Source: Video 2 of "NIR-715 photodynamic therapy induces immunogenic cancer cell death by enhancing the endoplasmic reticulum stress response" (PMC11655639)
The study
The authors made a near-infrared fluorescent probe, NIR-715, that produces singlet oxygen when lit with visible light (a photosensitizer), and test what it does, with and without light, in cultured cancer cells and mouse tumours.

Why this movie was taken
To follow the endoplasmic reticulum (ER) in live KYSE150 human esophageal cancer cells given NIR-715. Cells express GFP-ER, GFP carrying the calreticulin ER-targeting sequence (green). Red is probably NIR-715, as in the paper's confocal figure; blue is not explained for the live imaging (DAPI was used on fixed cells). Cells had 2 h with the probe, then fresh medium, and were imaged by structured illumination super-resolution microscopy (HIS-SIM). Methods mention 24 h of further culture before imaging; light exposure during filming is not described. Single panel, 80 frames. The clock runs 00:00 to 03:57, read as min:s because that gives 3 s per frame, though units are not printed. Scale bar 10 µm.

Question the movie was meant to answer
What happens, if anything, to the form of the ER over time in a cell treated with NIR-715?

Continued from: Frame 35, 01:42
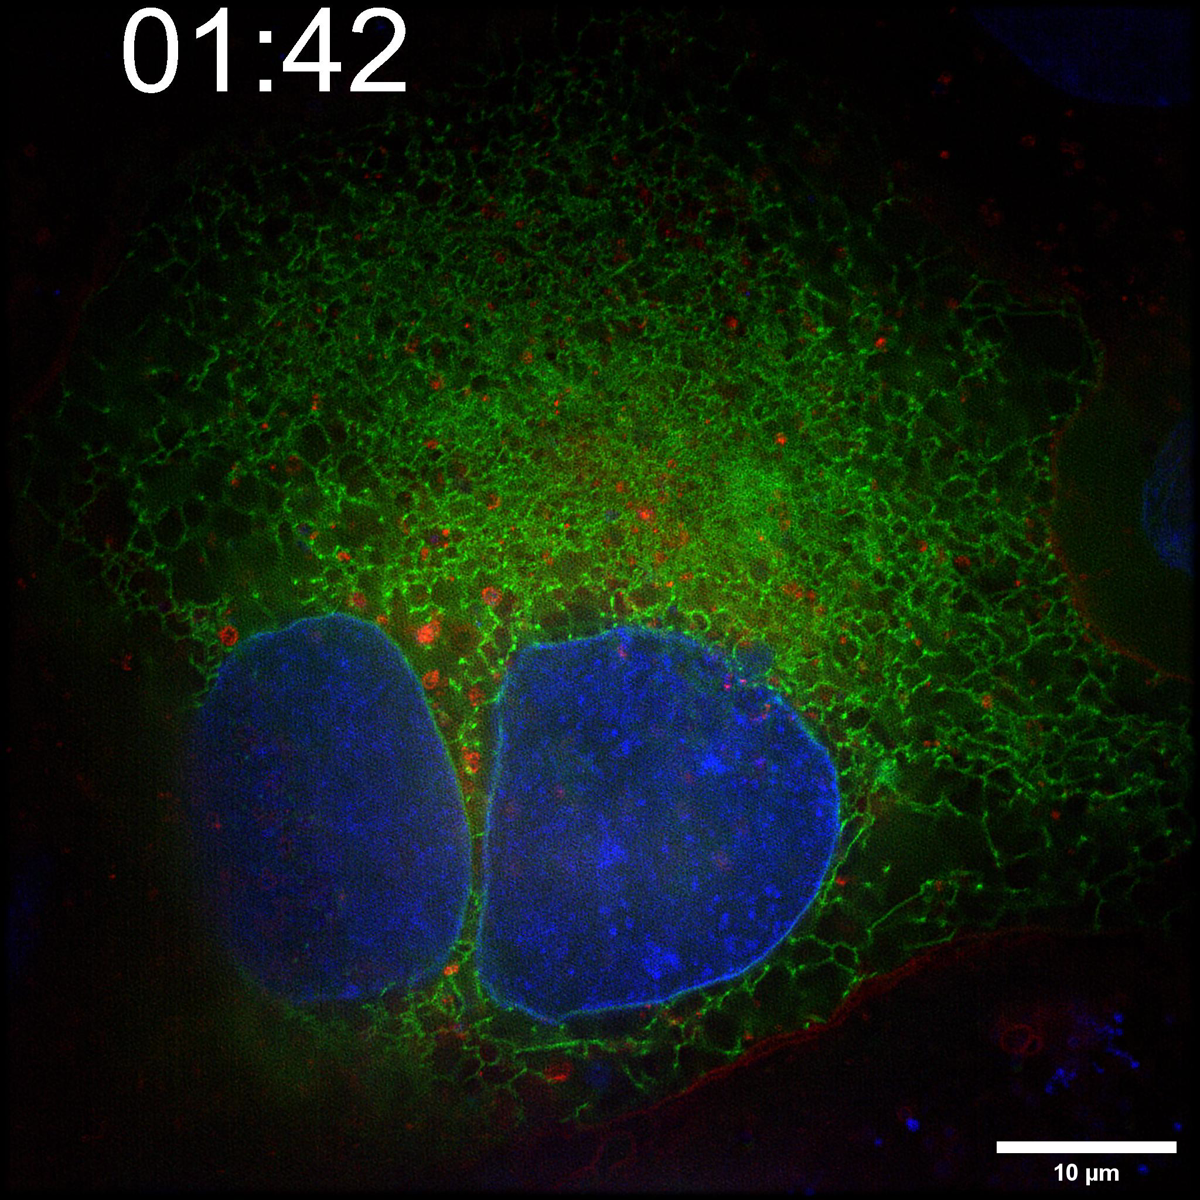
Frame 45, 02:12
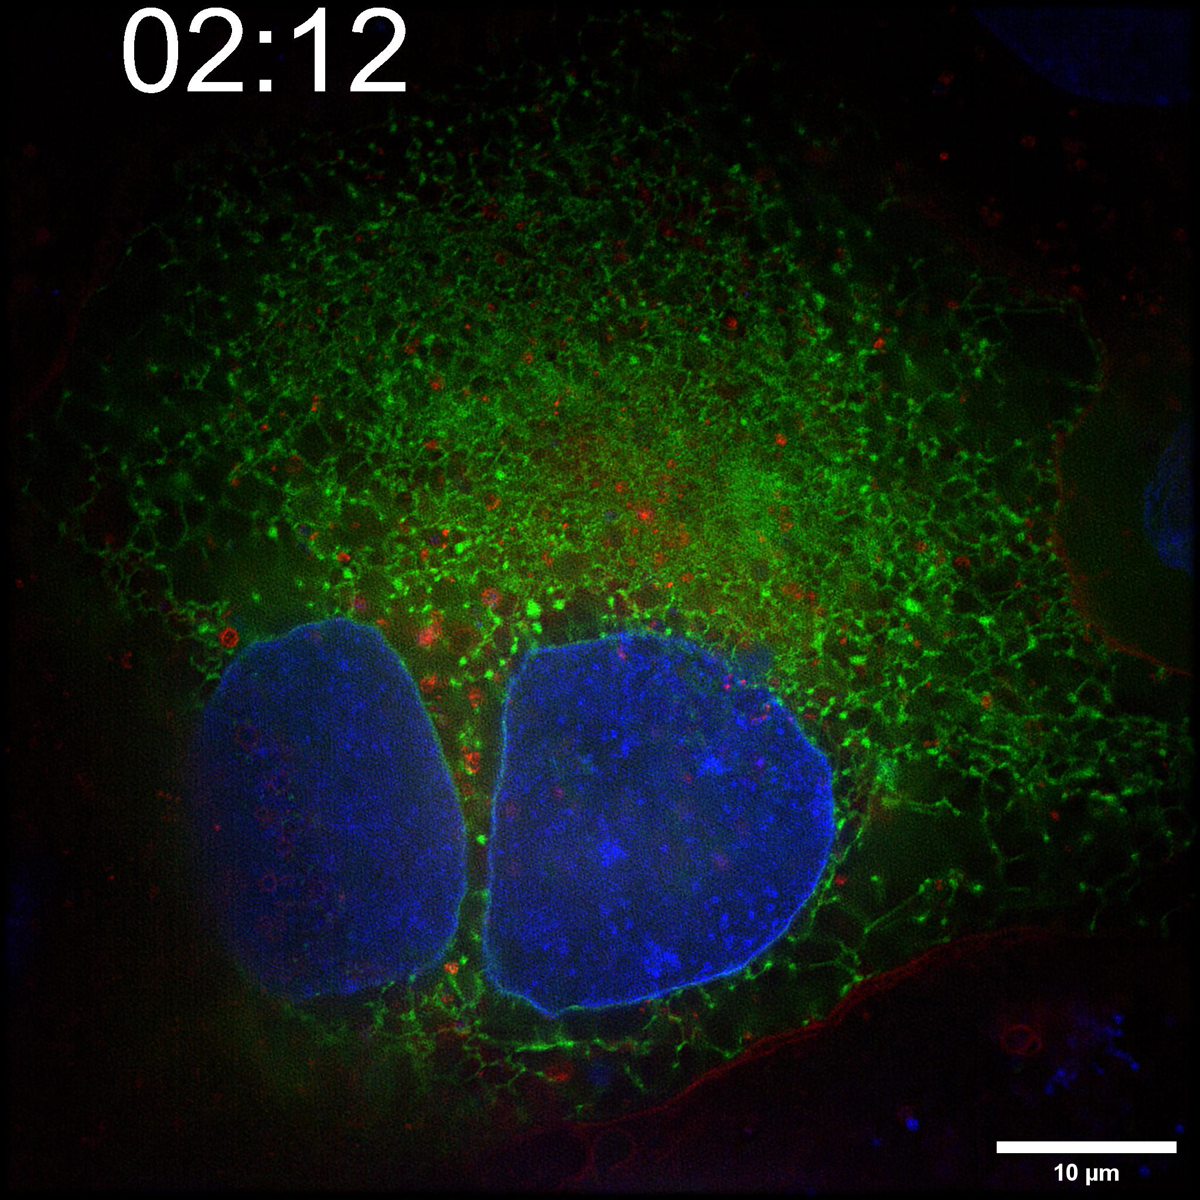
The ER now loses its even tubular form. Its lumen gathers into bright swellings while the tubules between them thin, first clearly by about 01:57 and more strongly by 02:12. Beads enlarge at and between junctions above the nuclear cleft, then across the open web, and strands beside the larger nucleus become dotted. Chromatin clumps stay sharp, so defocus alone doesn't explain it. Because GFP-ER is luminal, this suggests redistribution of contents; whether faint necks still connect the beads isn't resolved.

A second compartment swells at the same time. Probe-lined rings over the smaller nucleus widen in place, the largest from about 0.8 to 1.1 µm, so at least part of their appearance is true enlargement rather than focus.

Singlet oxygen could cause the ER change by oxidising membrane lipids or shaping proteins, or by disturbing ER calcium. In neurons, NMDA-receptor stimulation fragments the ER rapidly and reversibly (PMC2668765), and too little atlastin activity fragments it too (PMC5021524). Without controls, imaging light alone remains possible. My view of the ER as undamaged no longer holds, and the slight beading at 01:00 may have been an early sign.

Both nuclei draw in again by about 0.3 µm, widening the cleft, perhaps from water loss or a height change. The bleb persists without visible spillage.

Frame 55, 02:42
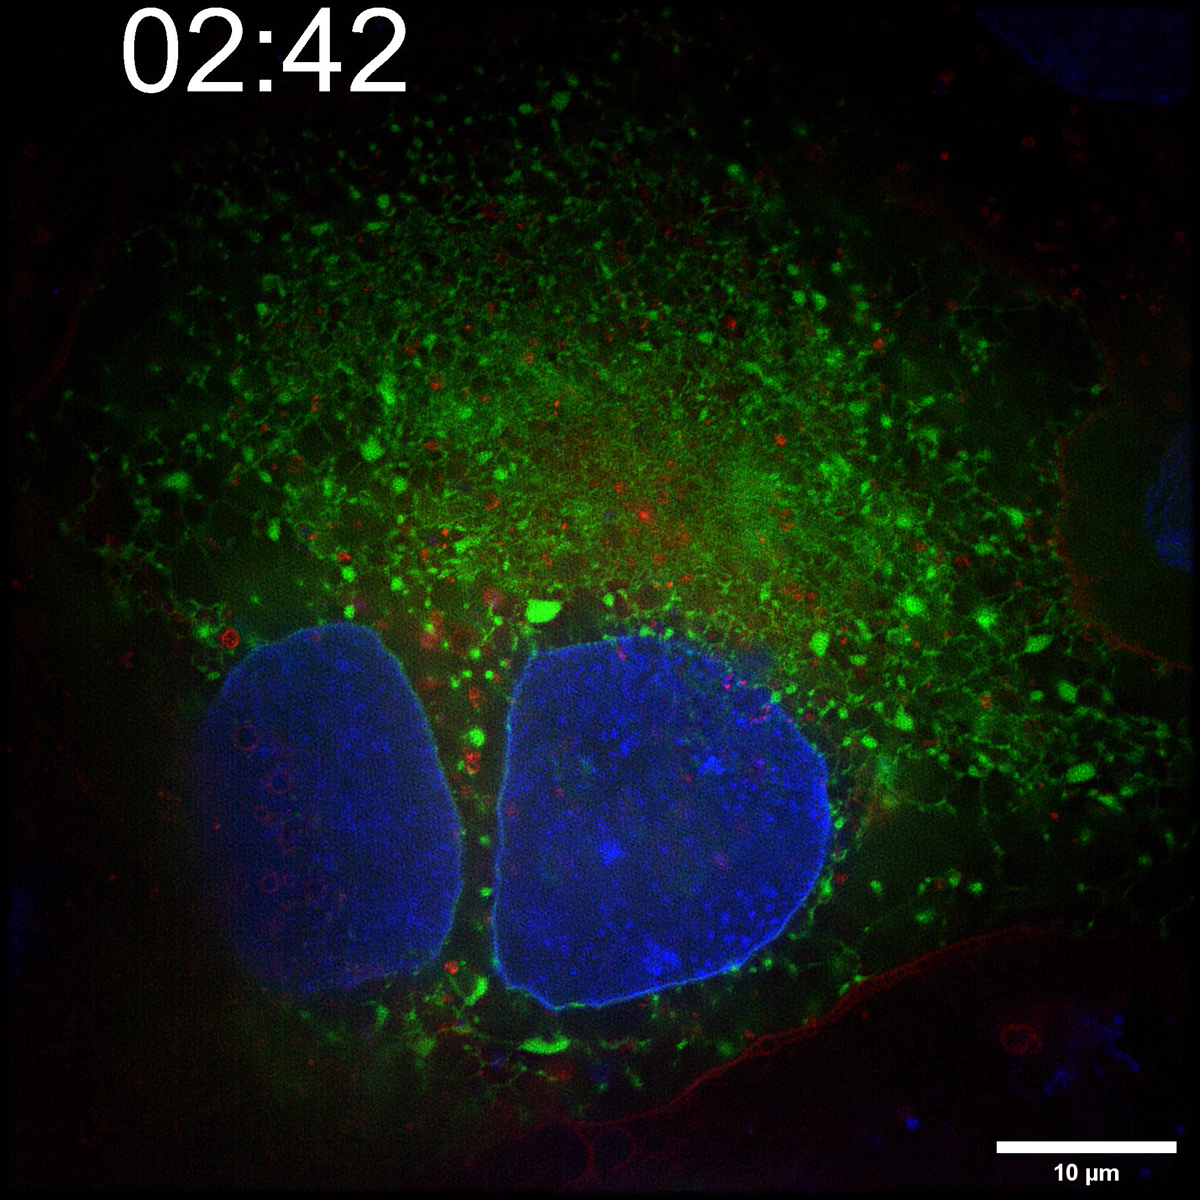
The ER is coarsening from a beaded network into fewer, much larger swellings. Just above the nuclear cleft, one bead grows from about 1.0 to 1.7 µm in equivalent diameter, widening and becoming irregular by 02:33 and reaching about 2 µm along its long axis, as if it drew in neighbouring lumen or merged with it. Similar swellings spread through the open web as polygons disappear, while the dense central meshwork stays finer and both envelopes remain smooth.

Larger swellings probably grow by fusion and by lumen draining from thin tubules, which have higher membrane curvature; water entry could add volume. Their brightness doesn't prove concentrated GFP-ER, because a wider lumen holds more in the light path. Fine strands still join some swellings, so complete fragmentation isn't shown.

The swellings are distinct from the probe-positive bodies. Two of those bodies at the top of the cleft lose about half their signal and blur, while two lower in the cleft hold theirs, so uniform bleaching doesn't explain the loss; they may be leaking probe or leaving this plane. The rings over the smaller nucleus keep widening slowly, and a cluster of probe-lined vacuoles opens beside the larger nucleus's far side, so swelling isn't confined to the ER.

Both nuclei draw in further and the bleb persists, so progressive shrinkage gains support, though focus shift isn't excluded.

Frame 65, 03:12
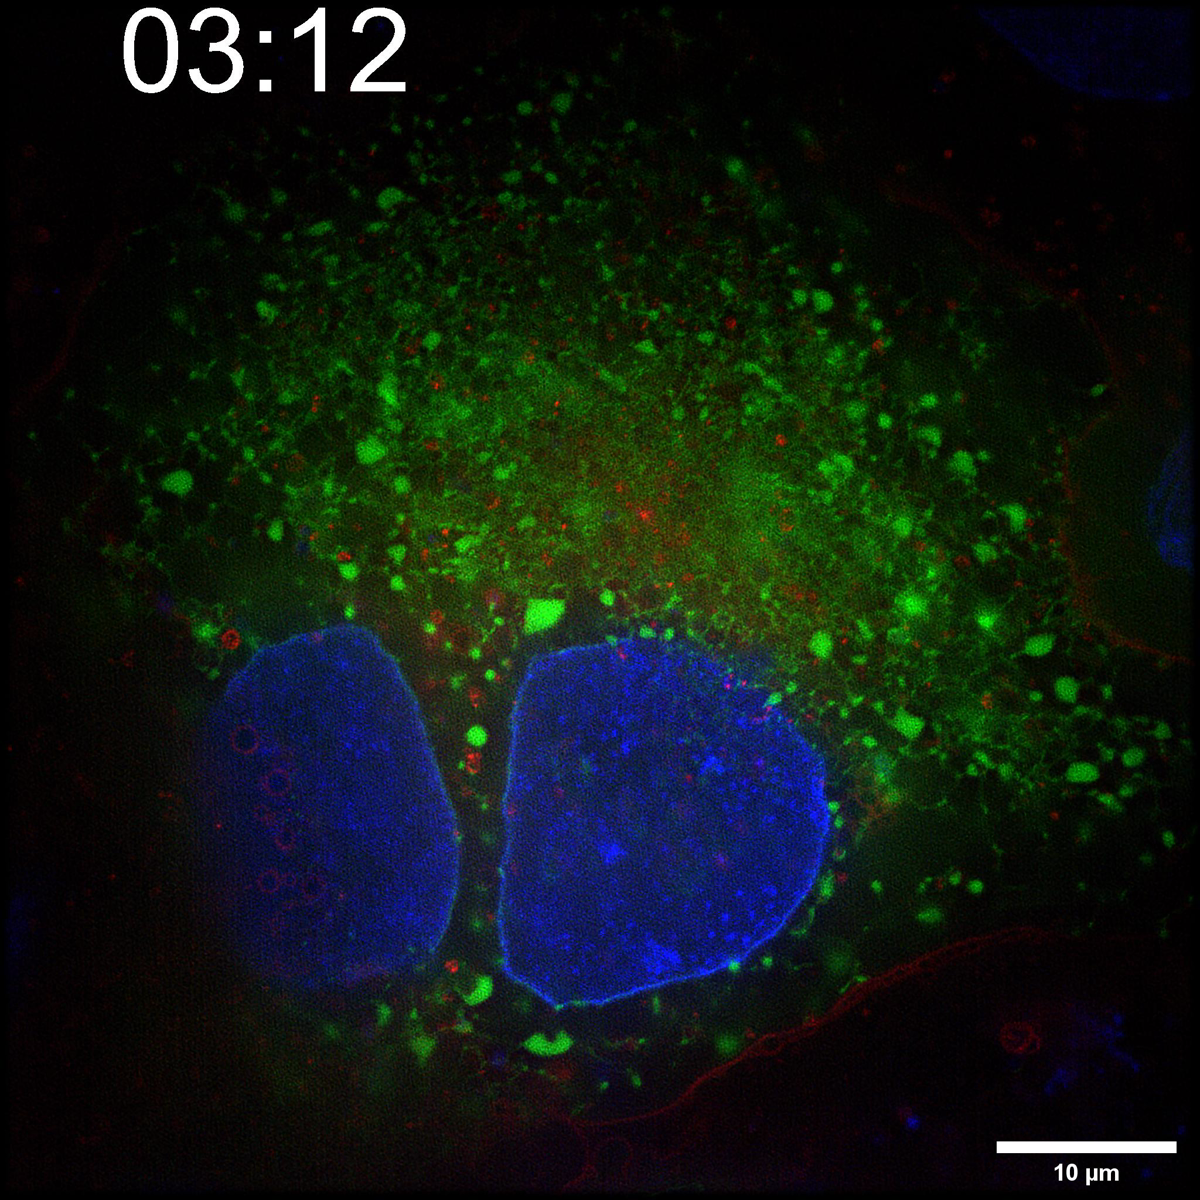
The ER now passes from beaded tubules to mostly separate-looking, rounded swellings. Those that were irregular at 02:42 become smoother and rounder, as membrane tension would favour once tubules are no longer held open. Most large ones can be matched between the two times. They enlarge gradually in place, including one in the nuclear cleft, from 1.0 to 1.1 µm, and the big one above it, from 1.7 to 2.1 µm, so lumen draining from nearby tubules, or water entry, now explains much of the growth better than fusion between large swellings.

The thin strands at the margins and around the larger nucleus become sparse and faint, although short ones still join some swellings, and even the dense central meshwork loses detail. That fits widespread but perhaps incomplete fragmentation; photobleaching recovery would test continuity.

The envelopes stay continuous, perhaps because lamina and chromatin support them. Both nuclei shrink a little more in outline, the smaller becoming angular, and the cleft widens. A faint DNA-dye haze thickens around both nuclei on all sides, while the bleb blurs into it. Because the haze isn't centred on the bleb, a change in nuclear height or focus is likelier than spillage from it.

The probe-lined rings over the smaller nucleus widen further, to about 1.1–1.5 µm, and the vacuoles beside the larger nucleus become distinct. The two upper cleft bodies fade further. These compartments stay separate from the ER swellings.

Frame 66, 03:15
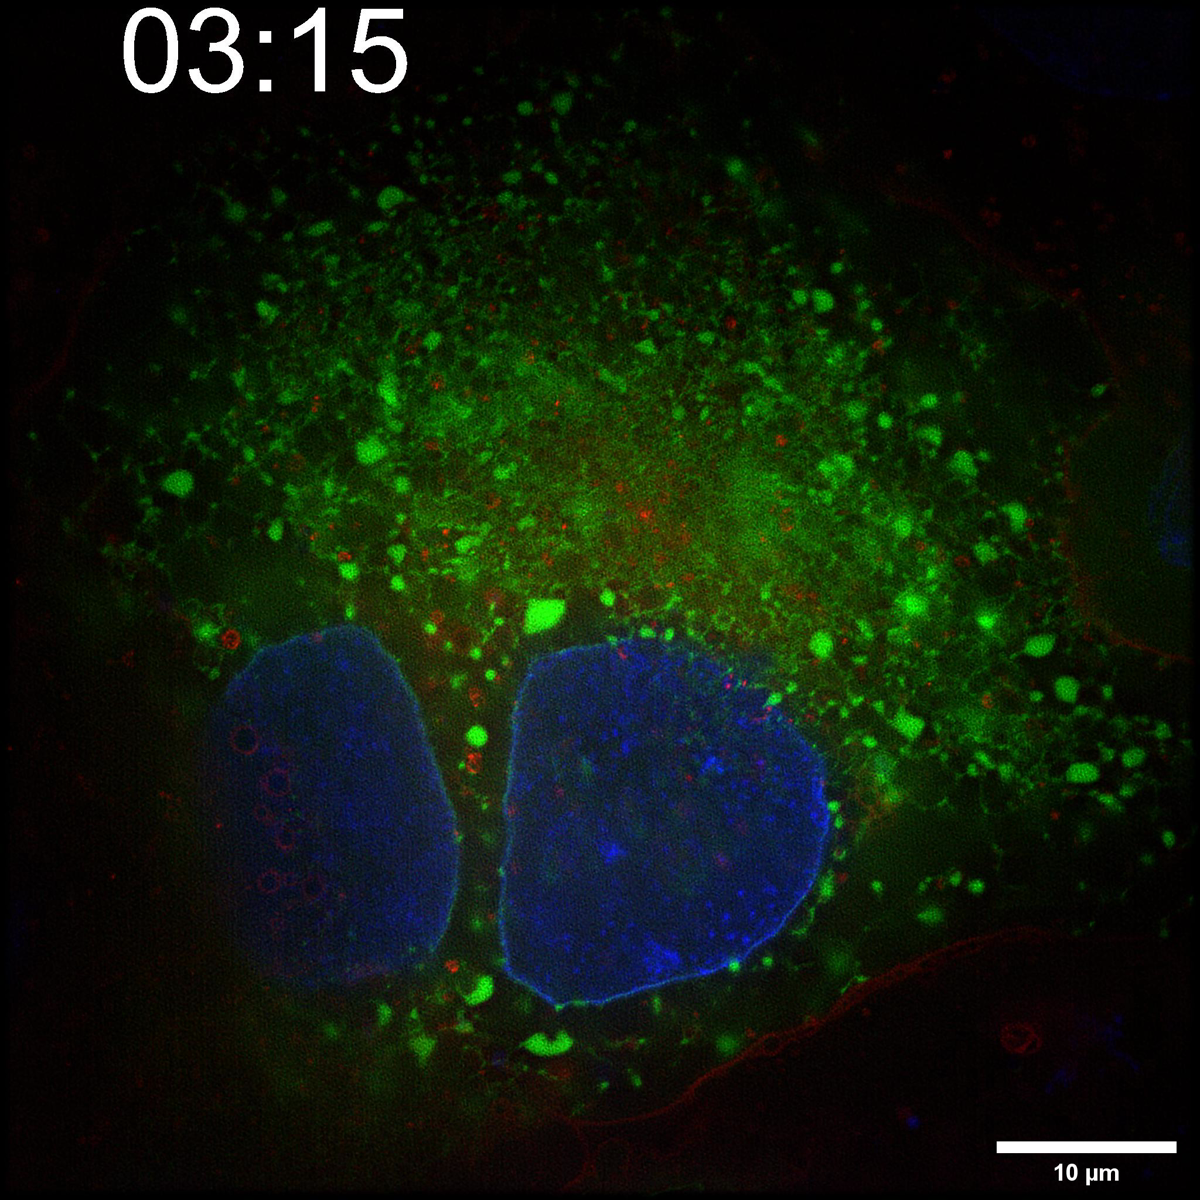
The ER stays in its swollen, broken-up form over these 3 s. The large swellings, including the one above the nuclear cleft and the one within it, keep their places, sizes and outlines, so the conversion is neither reversing nor jumping ahead.

The DNA-dye signal drops abruptly by about a third, but chromatin clumps and nuclear outlines stay put, and nuclei in neighbouring cells dim too. DNA loss or envelope rupture would not strike several cells at once, so a change in excitation, detection or display scaling is likelier. GFP-ER brightens by about 6% at the same moment, as it did at 01:42. The faint GFP haze over the nuclei rises with it, so it isn't evidence of ER contents leaking in.

With the brighter signal, the short fine strands between some swellings in the outer web are easier to see, in the same places as before, so residual connections remain possible.

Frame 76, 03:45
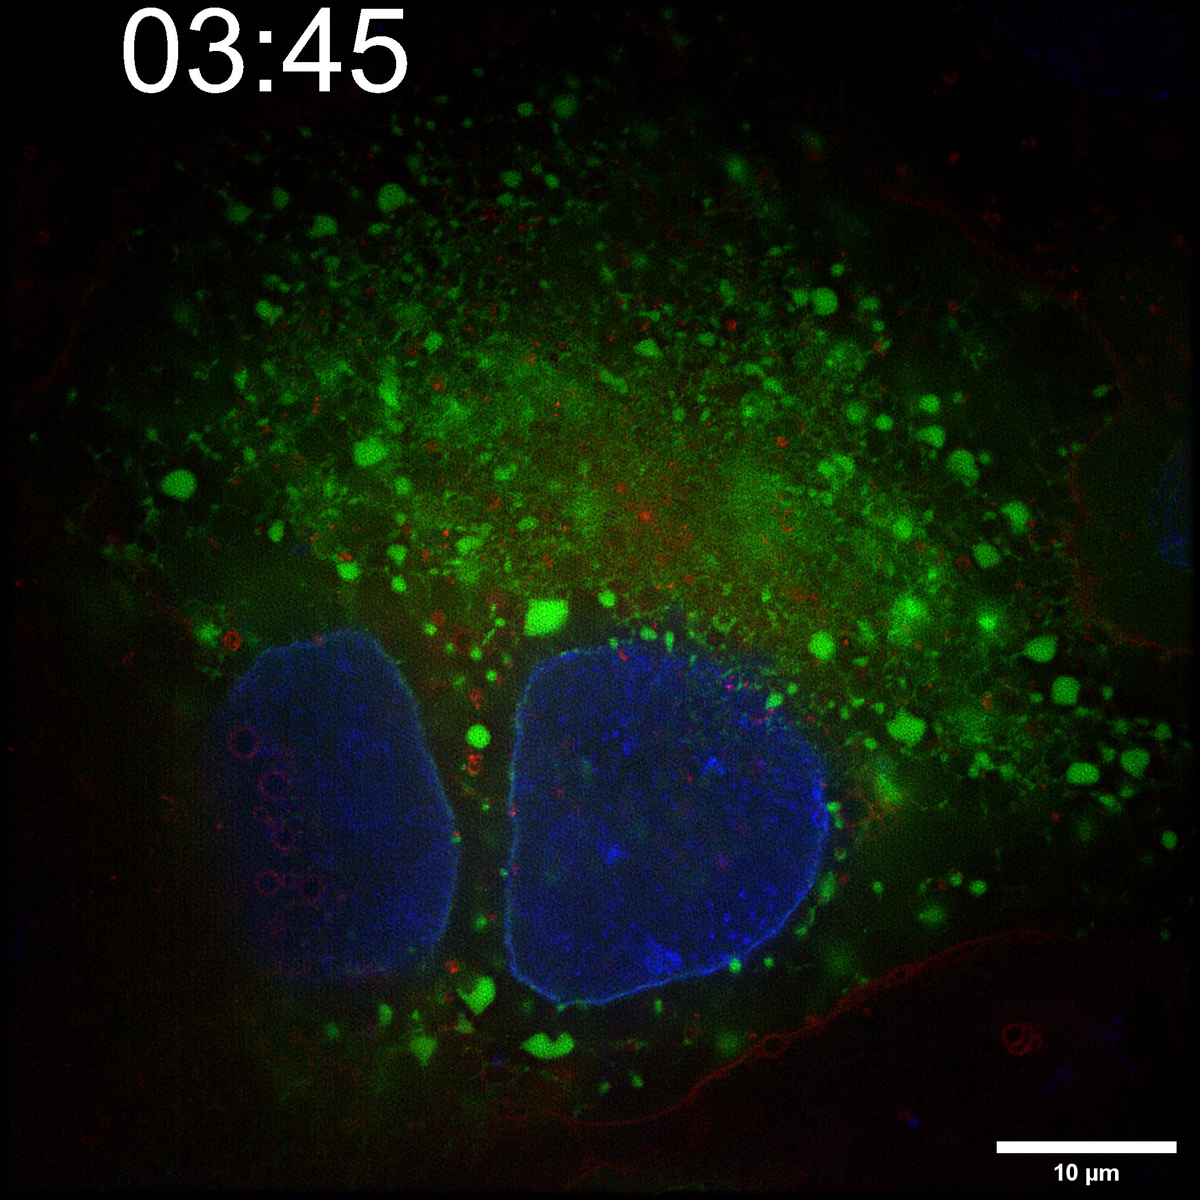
The ER stays broken up and its conversion is slowing. Nearly every large swelling can be matched across these 30 s. Several become slightly larger and rounder, including the one in the nuclear cleft and those toward the neighbouring cell, while the smallest beads and fine strands around them grow sparser. Lumen still draining from residual tubules, or water entry, would explain this, though fading GFP-ER exaggerates the loss of strands. The swelling above the cleft stays angular and the one beneath the nuclei stays crescent-shaped, perhaps held by remaining connections or crowded by other structures.

No tubule visibly regrows to rebuild polygons, and swellings and probe-positive bodies scarcely move. Rebuilding would need tubule extension and atlastin-driven fusion, so energy loss, microtubule damage or oxidised shaping proteins could block it; the movie can't tell which.

In the probe-lined cluster beside the larger nucleus, one vacuole enlarges to about 1.5 µm while a neighbour is squeezed, and the rings over the smaller nucleus also widen slightly. Water entry or membrane fusion could do this.

The larger nucleus draws in about 0.4 µm on its cleft side and the smaller one shortens slightly, continuing the earlier trend. Both envelopes remain continuous. The bleb is still traceable as a blurred DNA-dye bump on the larger nucleus, without a visible stream from it.

